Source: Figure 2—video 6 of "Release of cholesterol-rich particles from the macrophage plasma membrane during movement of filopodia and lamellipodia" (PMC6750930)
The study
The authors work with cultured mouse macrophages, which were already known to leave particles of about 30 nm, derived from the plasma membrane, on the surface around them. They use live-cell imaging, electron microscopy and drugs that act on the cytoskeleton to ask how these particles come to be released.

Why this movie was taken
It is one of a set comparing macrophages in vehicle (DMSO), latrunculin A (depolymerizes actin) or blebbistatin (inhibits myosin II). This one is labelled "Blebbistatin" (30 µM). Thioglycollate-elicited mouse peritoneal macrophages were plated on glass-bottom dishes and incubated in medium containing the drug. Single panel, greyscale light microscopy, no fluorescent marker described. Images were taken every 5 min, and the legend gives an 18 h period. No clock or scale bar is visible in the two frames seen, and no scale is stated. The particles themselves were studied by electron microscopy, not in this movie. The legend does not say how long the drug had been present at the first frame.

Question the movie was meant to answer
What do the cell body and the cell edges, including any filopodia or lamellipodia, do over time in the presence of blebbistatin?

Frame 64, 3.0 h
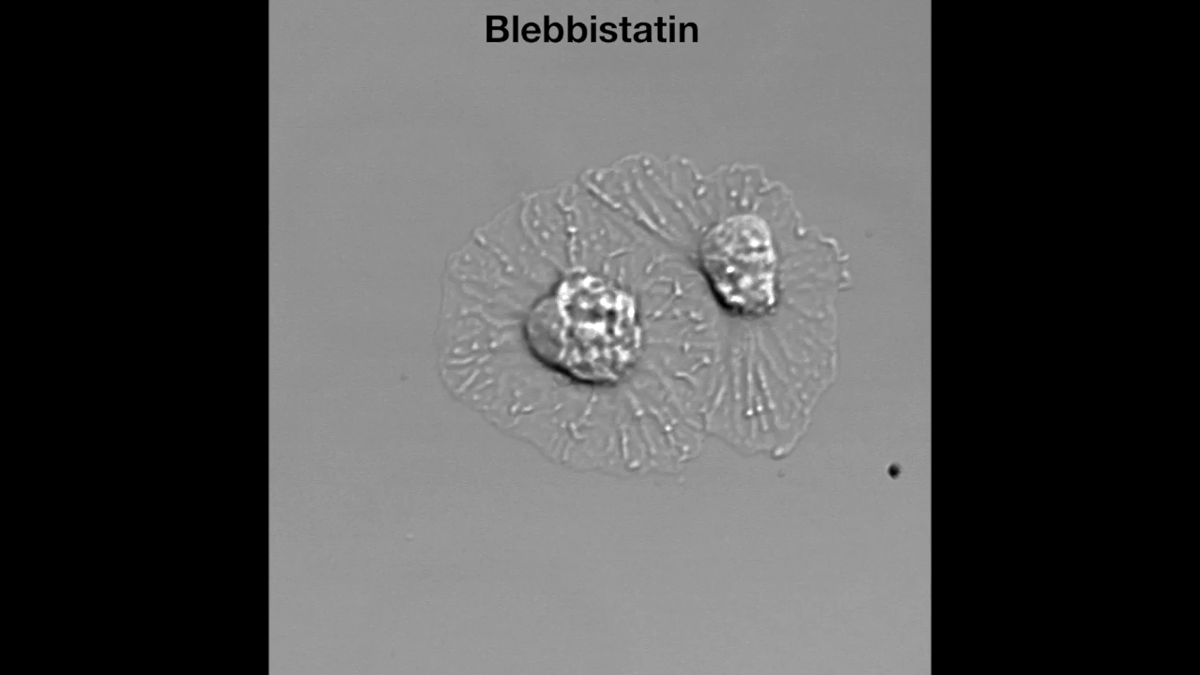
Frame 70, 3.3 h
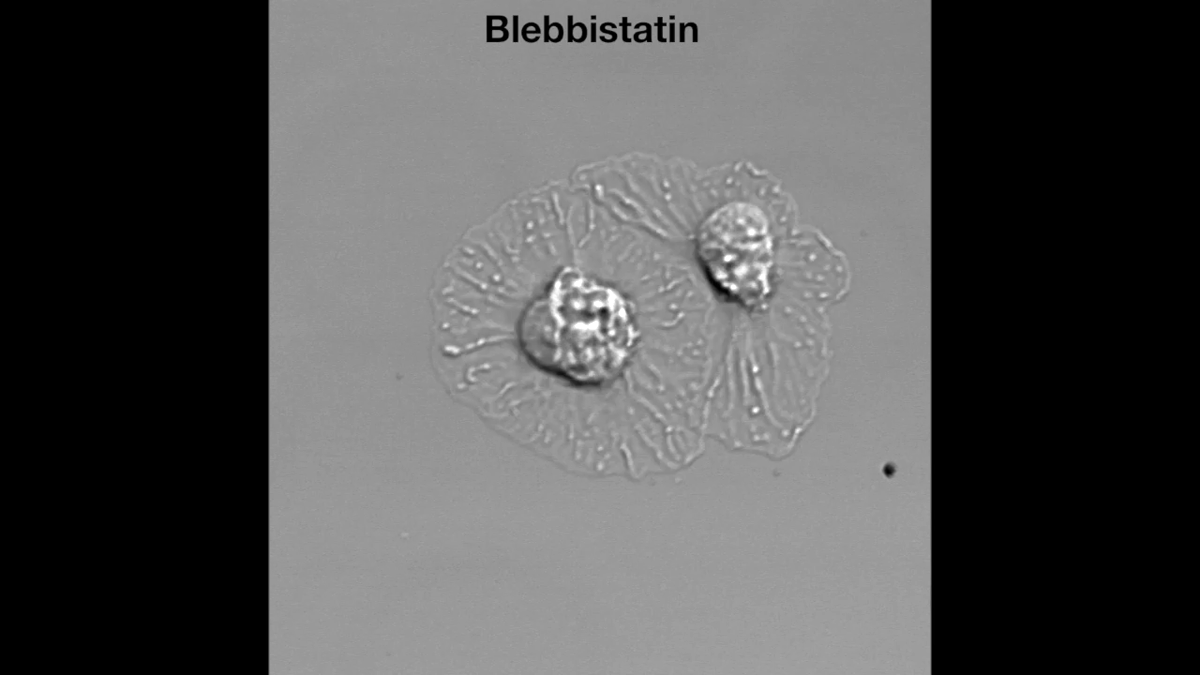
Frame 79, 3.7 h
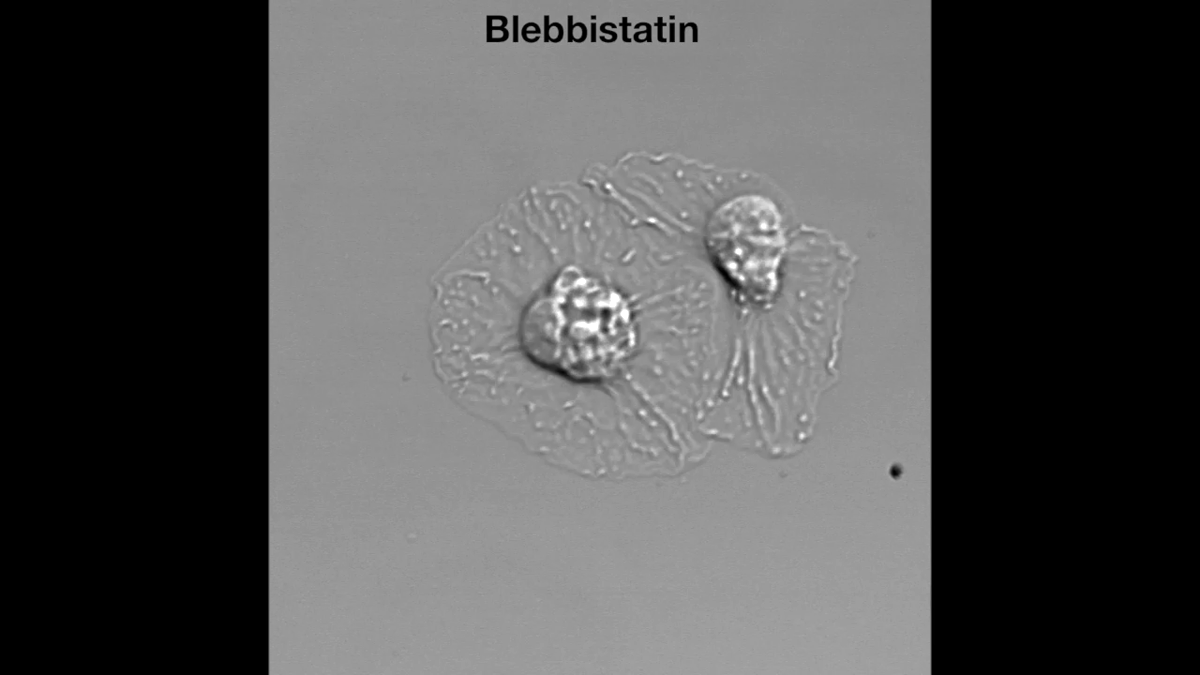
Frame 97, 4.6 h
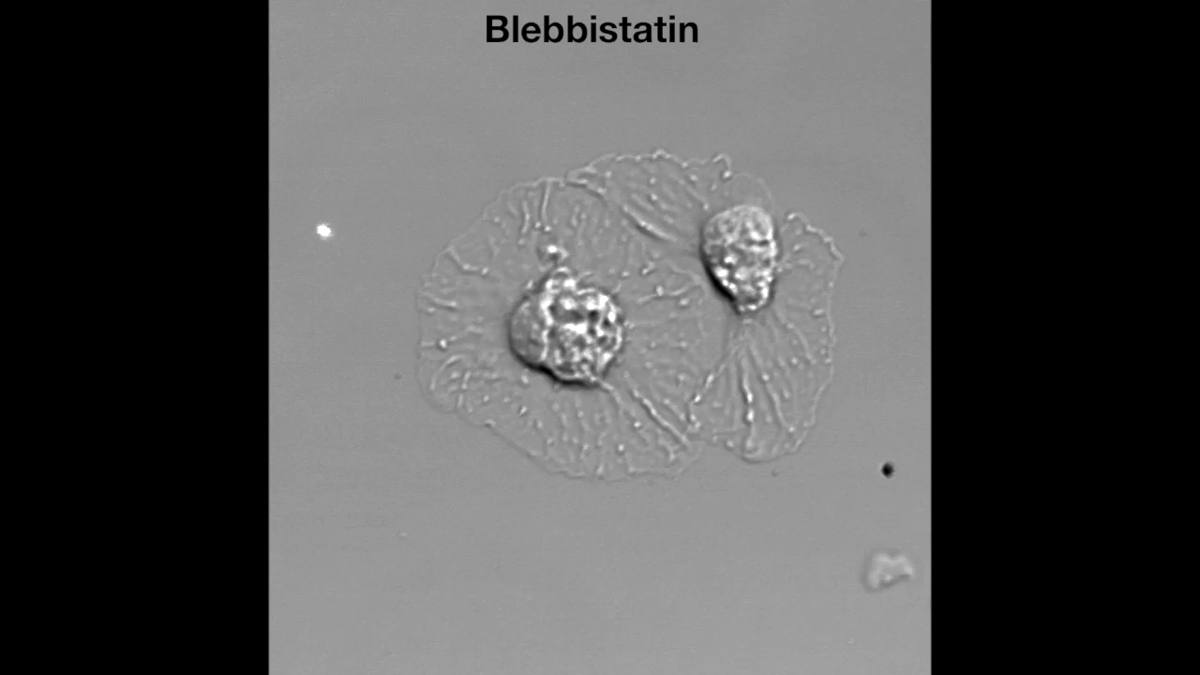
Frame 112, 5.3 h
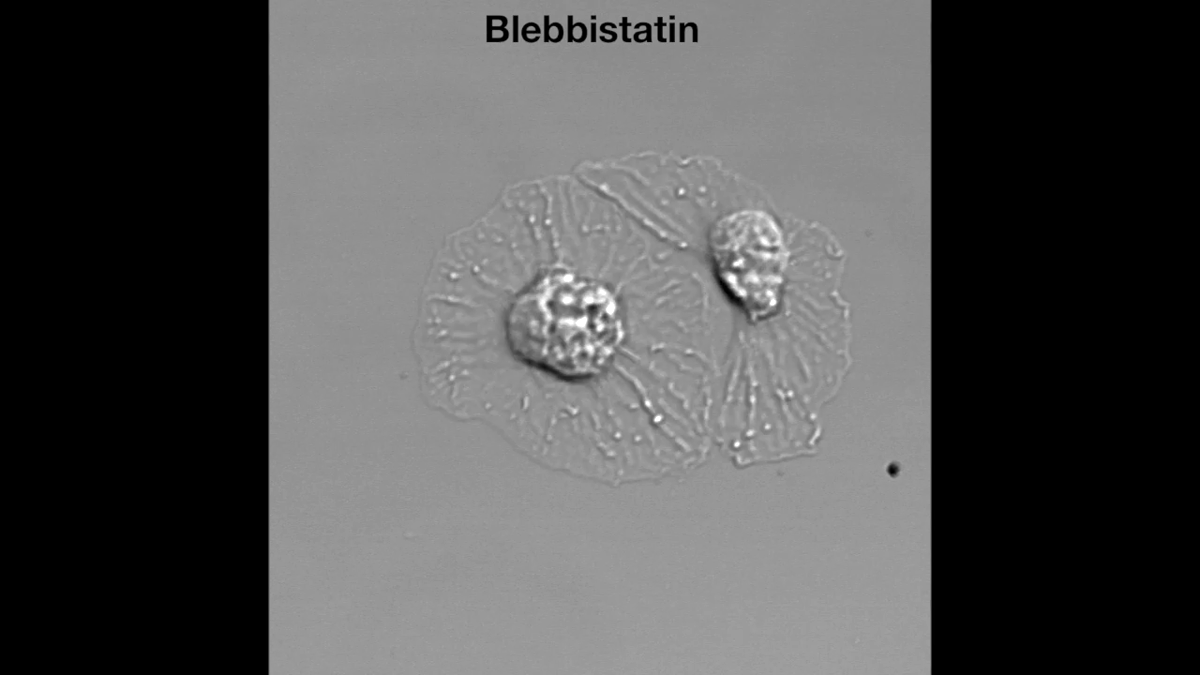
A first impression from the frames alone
Each cell directs its most durable thread bundle to an opposite end of the shared contact. Seen: from about 2 h a thick bundle runs from the larger body toward the lower cusp and keeps re-forming to at least 17.5 h. The neighbour keeps a similarly durable band from its body to the upper corner of the overlap. Together they make a roughly two-fold rotational arrangement, although the neighbour also has a strong lower fan. Individual threads turn over but these directions persist, unlike most other threads. Inference: contact ends may be tension or adhesion foci that fold membrane along the line of pull, or cortical sites that capture microtubules and organelles. The notes treat the bundles separately and do not relate them to the ends of the contact.

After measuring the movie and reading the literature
Drifting folds keep rebuilding bundles at lamella corners
In one pair of touching blebbistatin-treated macrophages, fine radial threads in both cells drift sideways from two flanks and meet on the longest axis of the spread sheet, in one cell rebuilding a bundle at one end of the contact for most of the recording, but the two cells do not each claim an opposite contact end.

The first reader saw durable thread bundles pointing to opposite ends of the contact between two blebbistatin-treated macrophages. The durability is real; the neat arrangement is not. What causes the bundles cannot be settled here: the movies offer no corner without contact, no contact without a corner, and no label. Everything below comes from one pair of cells.

The movie holds 126 distinct images without stage drift. Averaged over time, most of the larger cell's radial threads blur away, but one bundle toward the lower cusp remains. Its time-mean strength is 1.58 grey levels, against 0.34 on the opposite side of the same cell, where threads have the same orientation. That comparison matters because the optics exaggerate threads running this way. The neighbour's band to the upper corner also persists, though much of it looks like the margin of its lobe. The neighbour has an equally persistent line toward the lower cusp, so the cells do not divide the contact ends between them.

Angle-time plots show why a direction outlives its threads. Beside the large cell's bundle, threads drift about 1 degree per image from one flank and 1.2-1.5 from the other, meet at about 40 degrees and merge. This holds in both halves of the movie, in a fixed lab frame, and far above shuffled images. The neighbour has a similar meeting line in its lower fan, but only one-sided inflow at its upper band.

In both cells the main meeting line lies within 4 degrees of the longest radius. In the large cell drift follows the outline's slope (r = 0.83), even on the edge that touches no neighbour (0.90), as expected if threads are carried inward from a cornered edge. Against this, the rule is not above chance across the whole neighbour (0.34) or along the contact border alone, and the upper band misses its corner by 25 degrees. It is the favoured explanation, not a demonstrated one. An adhesion at the contact end remains possible, since cusp and corner coincide.

A lone blebbistatin cell had similar threads but no durable axis; it is smaller and rounder. DMSO, latrunculin and FAK-inhibitor cells lack a comparable sheet.

The source paper says only that treated cells cannot project and retract; Figure 2 shows no pair. Sideways drift and zipper-like fusion are known in fibroblasts. Colliding hemocytes gather fibres into a contact cable, but transiently and not in myosin II mutants. What is left as new is persistence for hours, on the longest axis of a macrophage sheet, under a myosin II inhibitor whose continued activity was not checked.

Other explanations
1. Contact-end adhesion or tension anchor drawing in the network, as in hemocyte collisions (about 30%). For: the strongest sink is at the cusp; in hemocytes actin fibres move toward the nascent cable; drift along the contact border does not clearly follow its slope. Against: the neighbour's main sink is its longest radius, not exactly the contact end; the slope rule holds on the large cell's free edge; the hemocyte cable fails in myosin II mutants. Not excluded, because cusp and corner coincide.
2. DIC orientation bias: explains part of the apparent two-fold symmetry, unlikely to be the whole (about 5%). Against: opposite sides with identical thread orientation lack the bundle (1.58 v 0.34; 0.98 v 0.16), and bias cannot create convergent drift.
3. The neighbour's upper band is its lobe's side margin: likely for much of it, but does not explain the large cell's bundle inside its lamella.
4. Microtubule or organelle tracks (about 5%): no marker; untested.
5. Drift made by body movement: rejected, opposite signs on two flanks and present in the lab frame.

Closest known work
PMC7296148 (opened, passages), the nearest for drift: in fibroblasts, actin bundles drift sideways with retrograde flow, collide and fuse like a zipper, including with a myosin II inhibitor. Differs: disc-shaped cells, fusion over seconds, no long-lived meeting lines at corners or contacts in the passages read.
PMC4398973 (opened, passages), the nearest for contact: in colliding Drosophila hemocytes actin fibres move toward a cable at the contact. Differs: transient, and not formed in myosin II mutants.
PMC6750930 (source, opened): same movie, not described.
PMC3396643 (abstract only): a lead.
Left as new: a meeting line that persists for hours on the longest axis of a macrophage sheet under a myosin II inhibitor, in one pair.

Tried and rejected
'One bundle per opposite contact end': not upheld, since the neighbour has an equally durable line to the lower cusp. DIC bias as the whole cause: opposite-side control. Body motion: lab-frame strips. Slope rule: strong in the large cell, not above chance over the whole neighbour or along the contact border alone, untestable in the lone cell. Other meeting lines exist: large cell 175 deg (weak, coherence 0.24); in the neighbour's plot 159 deg, which lies over the large cell's territory. Method control: synthetic +1 deg/image recovered as 1.11, coherence 0.30. Drift above 4 deg/image at low coherence treated as aliasing.

